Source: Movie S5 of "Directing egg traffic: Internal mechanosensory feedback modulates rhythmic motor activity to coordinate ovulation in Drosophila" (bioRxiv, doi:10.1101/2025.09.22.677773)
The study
The authors examine sensory neurons of the lateral oviducts and motoneurons in the abdominal part of the ventral nerve cord (VNC) of adult female flies, and test with genetics and calcium imaging what they do during egg transport.

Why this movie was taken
It is part of the description of activity in neurons that make insulin-like peptide 7 (ILP7). Ilp7-GAL4 drives the calcium sensor GCaMP6m (brighter when calcium rises) in an ex vivo VNC preparation with the brain removed. The caption names the female-specific post-embryonic ILP7 neurons, described as glutamatergic motoneurons innervating the oviduct; the driver also labels other ILP7 neurons. No stimulus is mentioned. Single panel: signal appears in false colour (probably blue low, red high; no key given) over a purple-pink image of the tissue, probably transmitted light. Confocal, 118 frames; frame interval and scale not given.

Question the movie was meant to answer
How does the calcium signal in these neurons behave over time in the isolated preparation, and how do individual cells compare?

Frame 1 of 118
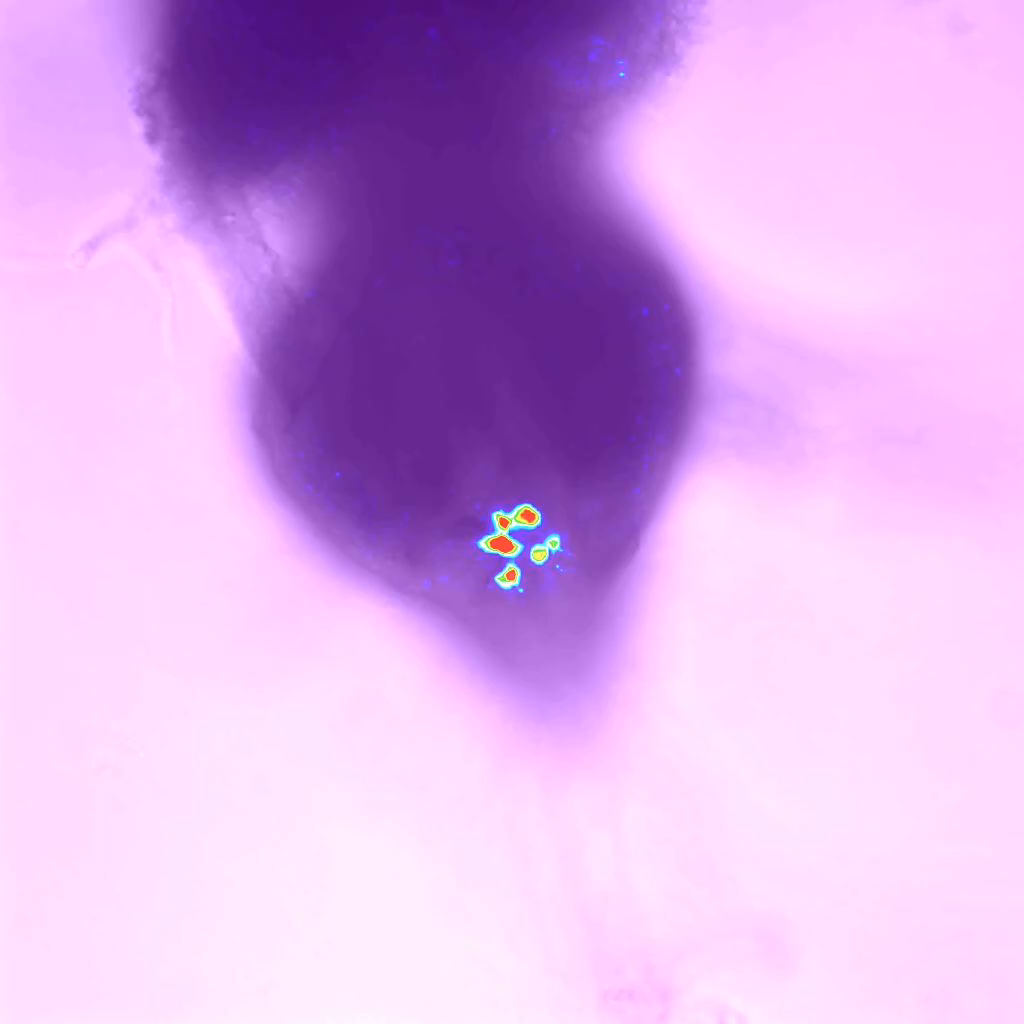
The ventral nerve cord narrows into its abdominal part, where a compact group of about six ILP7-GAL4 cell bodies lies near the posterior end. If these are the female-specific motoneurons named in the caption, their axons would leave through the abdominal nerve trunk, which fades out of focus beyond the tip, and release glutamate onto the oviduct; in other work glutamatergic ILP7 cells innervate the reproductive tract and can make the oviduct contract (PMC11327148). ILP7 interneurons sharing the driver cannot be excluded by position alone. In insects, motoneuron dendrites and synaptic inputs lie in the neuropil, away from the soma, so GCaMP6m here reports calcium that reaches the cell body when the neuron depolarises or fires, probably as a slow, smoothed readout of spiking.

With the brain removed, descending commands are gone, and sensory feedback from the reproductive tract is probably cut too. If both are absent, any rhythm that follows must come from the cord's own circuits or from the neurons themselves.

At the start the cells already differ: four reach the upper part of the signal scale, while two neighbours on one side of the cluster are lower, the smallest being weakest. That could mean unequal calcium, but GCaMP expression and depth of focus would also produce it. One frame cannot separate steady tone from a transient; each cell's change against its own baseline will.

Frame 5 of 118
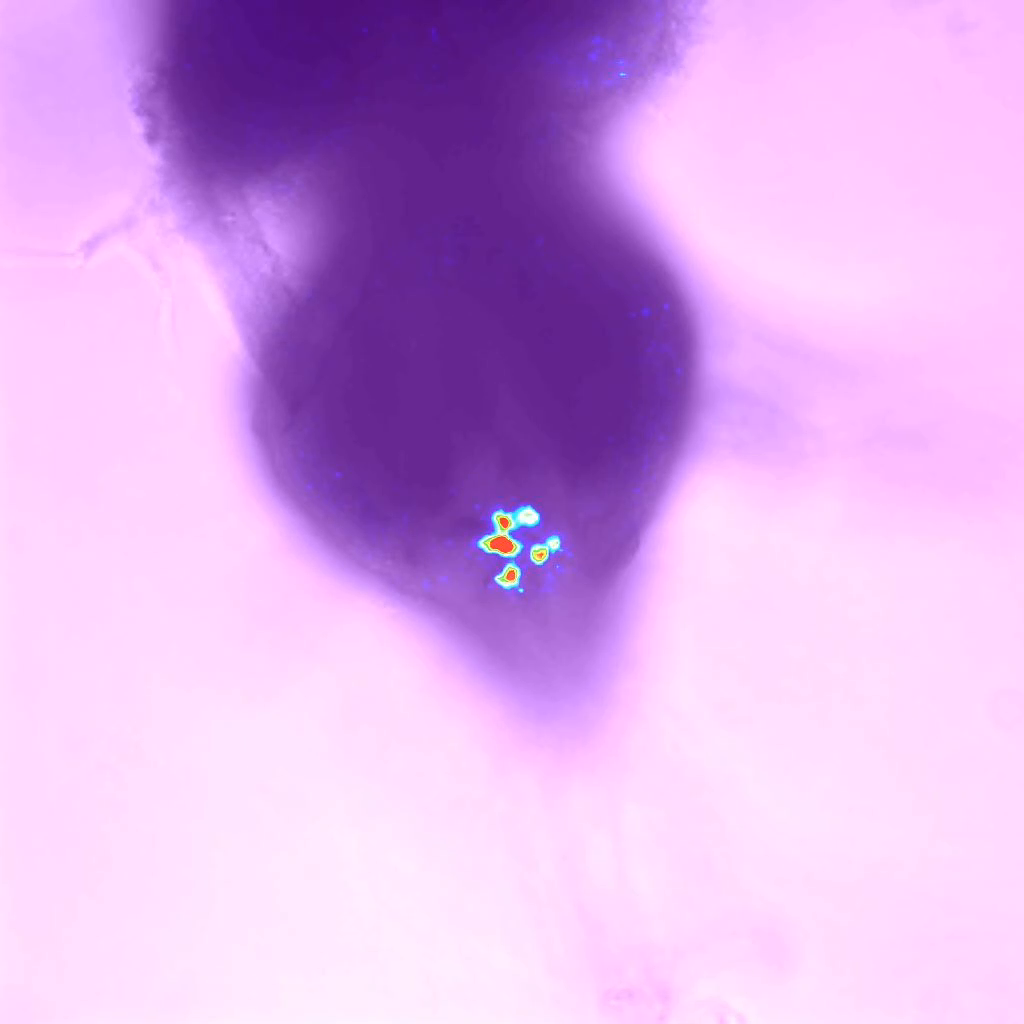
The most anterior cell of the cluster is losing calcium, step by step over all four frame intervals, from the top of the scale to near the lowest of the group. Its high starting signal was therefore at least partly a transient rather than fixed strong expression. The cell has probably stopped or slowed firing, so calcium entry drops while pumps and exchangers clear what remains; such a graded fall also includes the slow release of calcium from GCaMP6m.

Its touching neighbour and two other strong cells stay high, and the cluster keeps its position, which argues against a focus shift, bleaching or failing tissue as the cause. Changes within these three could be hidden if their display is saturated. The smallest cell dims slightly, only at the end, and the cell beside it merely flickers. These ILP7-GAL4 neurons are thus not all changing together here, suggesting at least partly separate drive. One decline cannot yet show whether the activity is rhythmic.

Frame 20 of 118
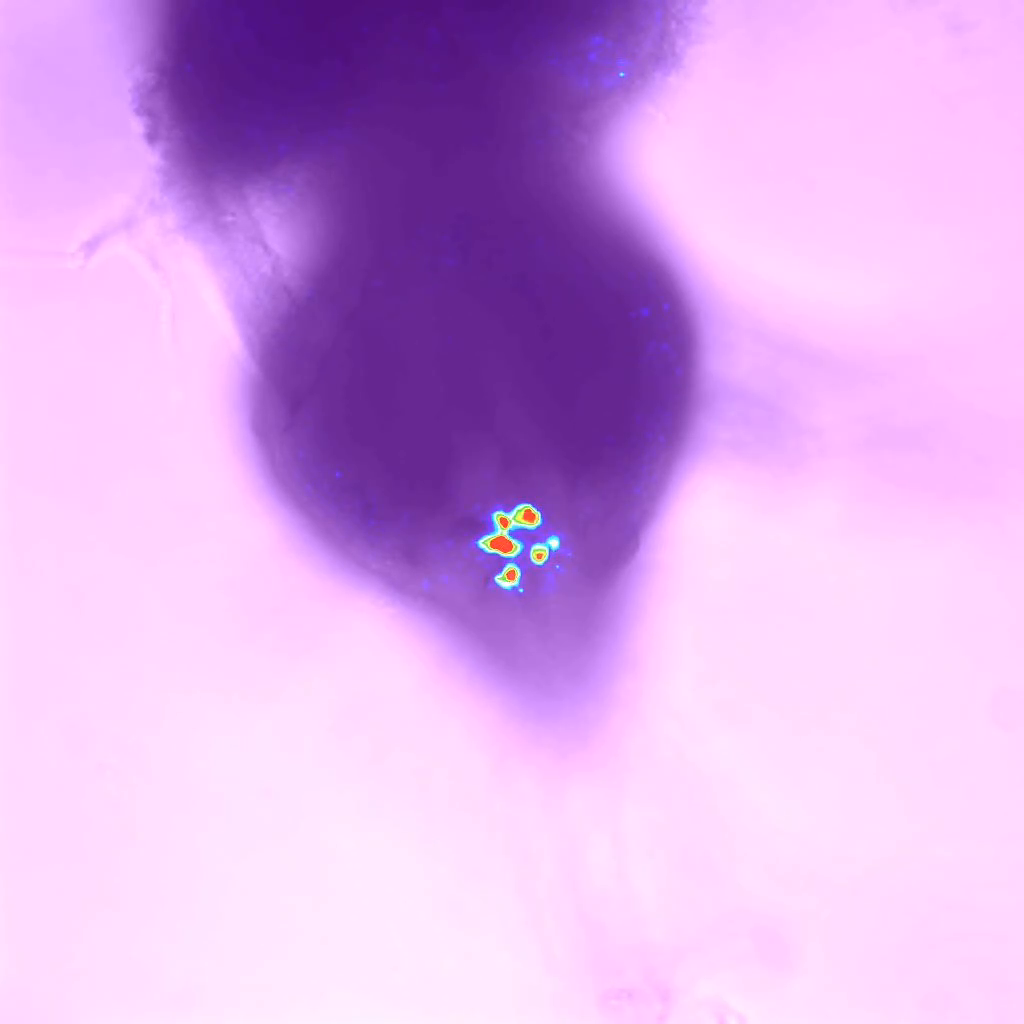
The most anterior cell ends its quiet phase and becomes active again with no stimulus mentioned. Its calcium keeps falling until frame 12, when it is the dimmest of the group and barely above the tissue, with no ramp upward beforehand. It then turns at frame 13 and climbs steeply, with its centre back near the top of the scale by frames 16–17 and still there at frame 20. On the display scale the climb takes about three frames where the fall over the same range took five to six. A rise faster than the fall fits an abrupt switch to renewed firing that brings calcium in quickly, after slow clearance and unbinding from GCaMP6m.

This recovery shows that the earlier loss was reversible, not bleaching or cell death. With the brain gone, the drive probably comes from local synaptic input or the cell's own bursting currents; this signal cannot tell which.

The other cells show no comparable dip or rise, only flicker, so nothing here suggests strong coupling to the touching neighbour. The centres of the strong cells may be saturated, but their dimmer rims also keep their size, so a pause as deep as this one would probably have shown. One fall and return is not yet a rhythm.

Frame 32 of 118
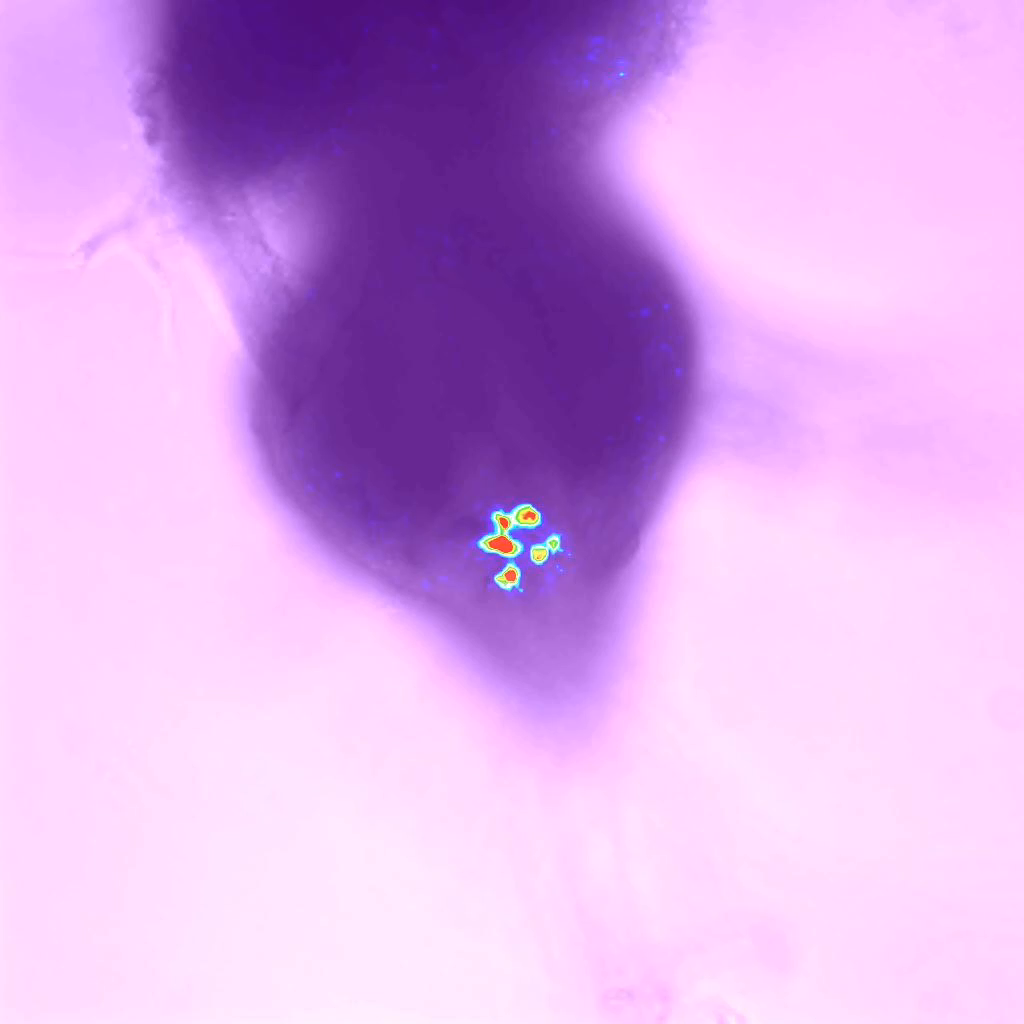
The most anterior cell stays in its active phase, keeping a centre near the top of the scale from frame 20 to 32 apart from brief sags around frames 24 and 28. Counted from its recovery near frame 16, this plateau has already outlasted the preceding dip, so no short, regular cycle is evident. Firing is probably sustained enough for calcium entry to balance extrusion, although a saturated centre would hide slow modulation.

The most posterior cell, one of the three other strong cells, gains calcium slowly: the part of it at the top of the scale grows by roughly half between frames 20 and 32. The smallest cell gains over the same period, from the low end of the scale to its middle by frames 30–32. The smallest cell's neighbour does not rise with them, and the touching neighbour and the large cell barely change, which argues against a shared focus change. Weak shared excitation or slow changes in each cell's excitability could lift these two, far more gradually than the anterior cell switches. Activity in the isolated cord therefore looks cell-specific in pace as well as in timing.

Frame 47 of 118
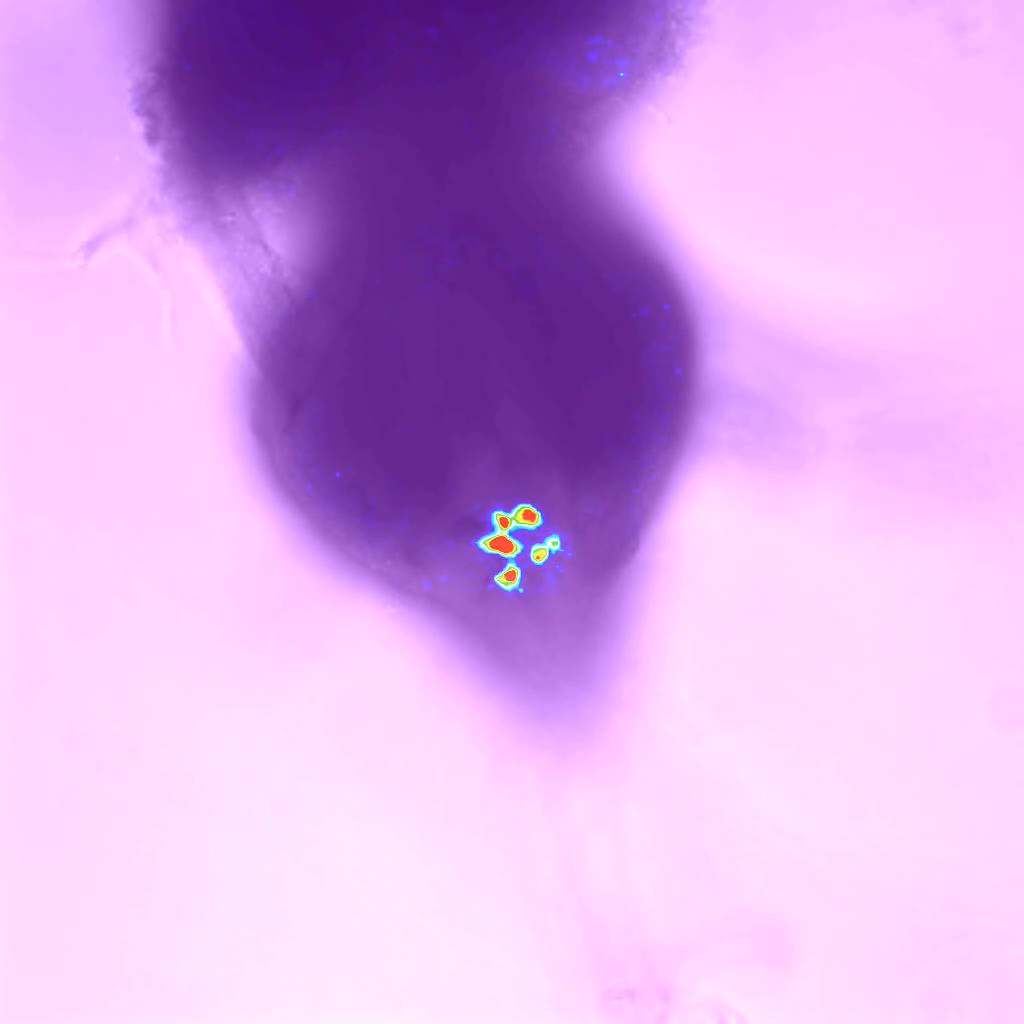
The most anterior cell goes through a second quiet phase and recovers again, so its activity now looks like repeated bouts. Its calcium drops sharply between frames 32 and 35 and tails off to a low near frame 39. It then jumps between frames 40 and 42, regains a high centre by frames 43–44 and holds there. The lows near frames 12 and 39, and the steep climbs near 14 and 41, are both about 27 frames apart, suggesting a slow cycle, although two cycles cannot prove regularity.

This fall repeats the shape of the first: a quick initial drop, then a slow tail, and again about twice as long as the climb. The cell probably ends each bout through slow inhibition or a self-limiting current that builds up during firing, and restarts abruptly. If it is a motoneuron, it would deliver glutamate in bouts.

The pause is not shared. The touching neighbour brightens somewhat through the pause, up to frame 43, then settles back, and the most posterior cell completes its slow gain near frames 38–43 before easing. The smallest cell is highest at frames 38–41 and drops at 42, just as the anterior cell recovers, making its gain a slow fluctuation.

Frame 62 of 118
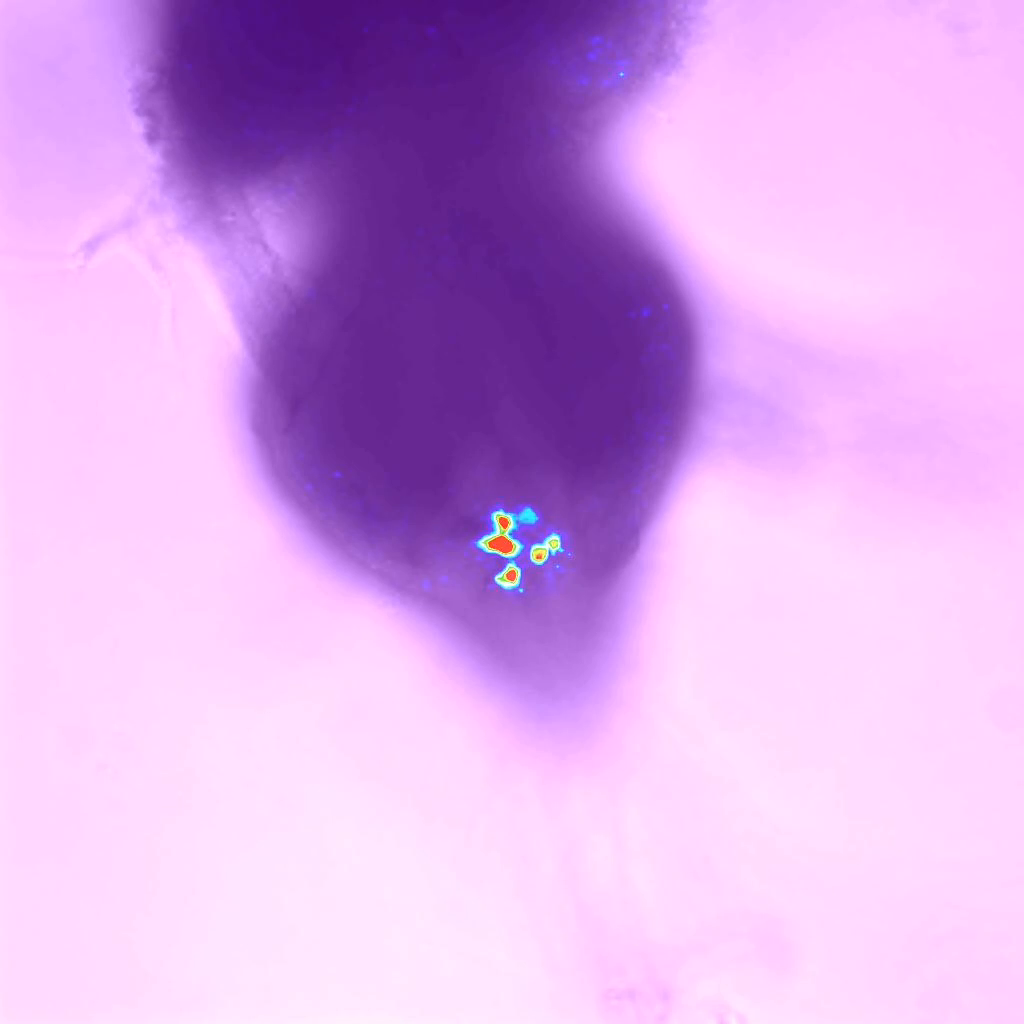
The most anterior cell ends its active phase again and enters a third quiet phase, which strengthens the case for repeated bouts. Its centre sags at frame 52, recovers by 54–55, then its calcium falls from 56 and is lowest of the group by 62. The fall begins roughly 24 frames after the previous one, but this active phase (about 43 to 56) is shorter than the last (about 16 to 32). The activity is therefore recurrent without being strictly regular, as expected if noisy local input or a self-limiting current ends each bout; the brief sag may be a bout that nearly ended early.

The touching neighbour and the large cell keep both their centres and their rims, so the pause again looks private to this cell. The most posterior cell continues to ease slowly from its earlier gain, with no matching drop.

The smallest cell gains calcium again from frame 48, peaks around 54–57 and eases only slightly. Both its gains began a few frames before the anterior cell's calcium fell and lasted into the pause, which might reflect linked inputs, but no such gain accompanied the first fall, so coincidence remains possible.

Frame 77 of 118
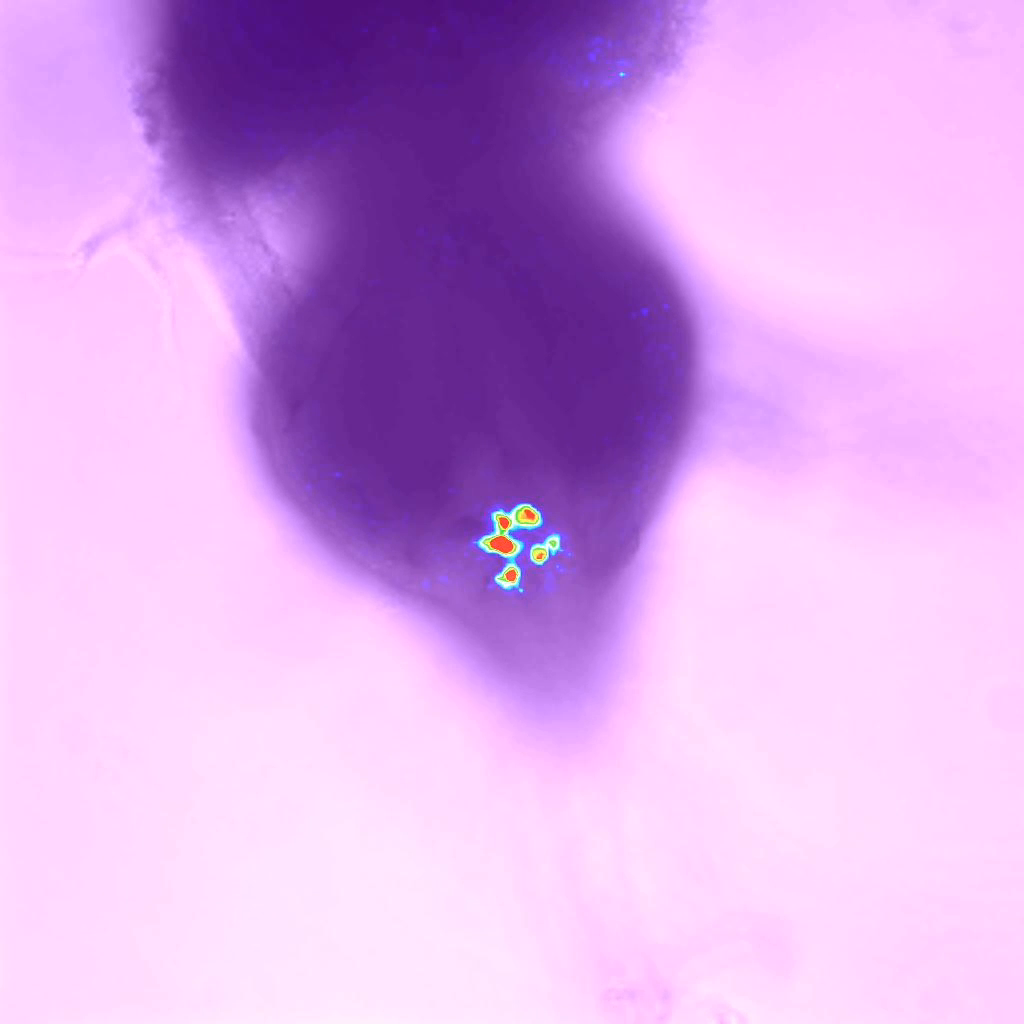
The most anterior cell completes its third pause and restarts on a similar schedule. Its calcium bottoms out near frame 65, barely above the surrounding tissue, then climbs steeply from 66, puts its centre back near the top of the scale by about 70 and stays there. Lows near 12, 39 and 65, and recoveries near 16, 43 and 69, are 26–27 frames apart, although the active phases differ in length. A slow oscillator, in the cell itself or in a local circuit driving it, therefore becomes more likely than random input, and it needs no brain. Each climb again takes about three frames and starts without a ramp, as if the cell switches state rather than drifting into activity.

The smallest cell holds its gain until about frame 65 and slips back by 67–68, again losing it as the anterior cell recovers. This second match makes opposed or delayed inputs a little more plausible, but the change is small. The other strong cells show no matching pause, so any shared drive does not visibly pace the whole cluster.

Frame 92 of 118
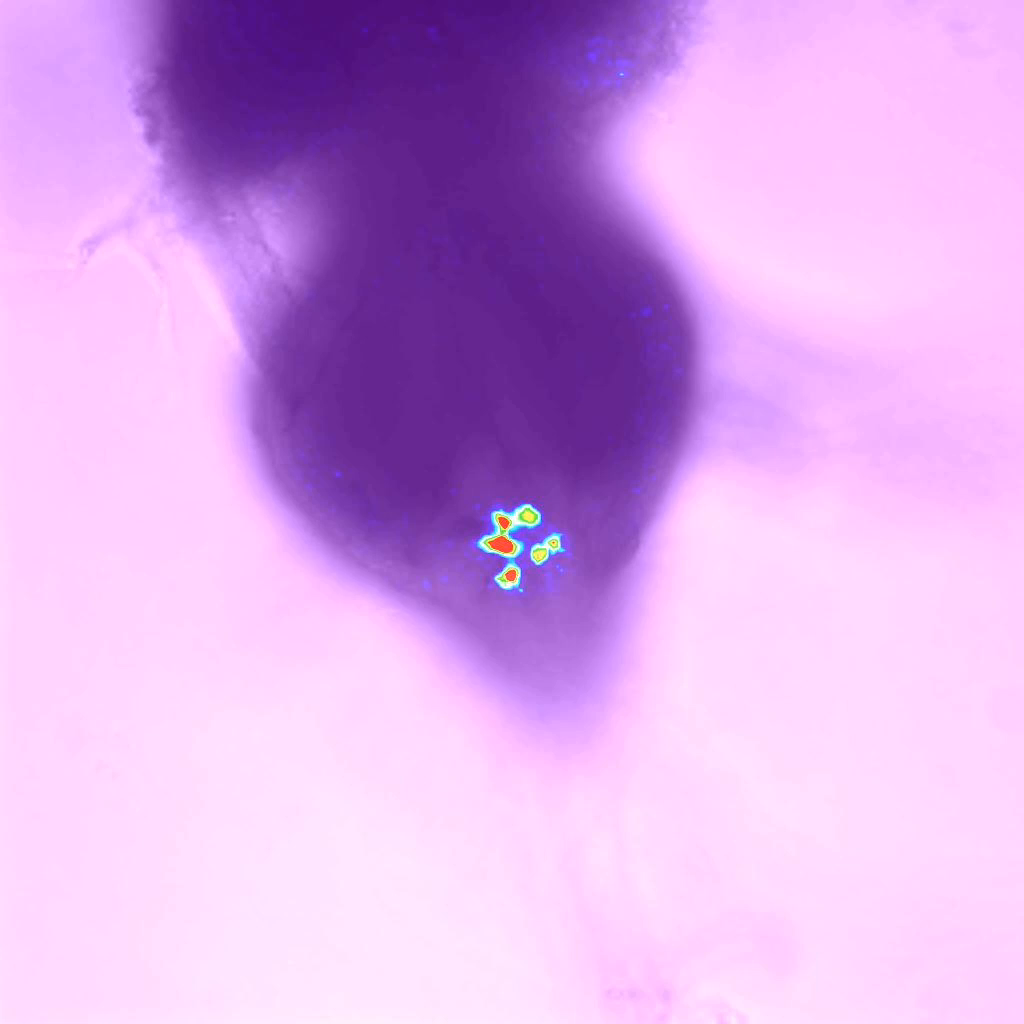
The most anterior cell appears to be ending its active phase for a fourth time, after its longest plateau yet, from about frame 69 to 91. By frame 92 its calcium has dropped to the middle of the scale, so firing has probably slowed and extrusion now exceeds entry. The previous two falls began near frames 32 and 56, and this one begins about 35 frames later, so the ends of its bouts are more loosely timed than its recoveries so far. A noisy slow oscillator would fit, in which the build-up of inhibition or of a self-limiting current varies from bout to bout, but only a further low would confirm a full pause.

Meanwhile the smallest cell's neighbour, which had only flickered, produces one distinct calcium transient: its high-signal area grows several-fold at frames 81–85, peaks at 82 and is gone by 86. The smallest cell brightens at 79–82 and the anterior cell's touching neighbour peaks near 80. The tissue stays equally sharp and the anterior and most posterior cells do not follow, so this is probably brief activity, perhaps from a partly shared input, rather than a focus shift. The smallest cell is rising again at 92, possibly a third match with the anterior cell's fall.

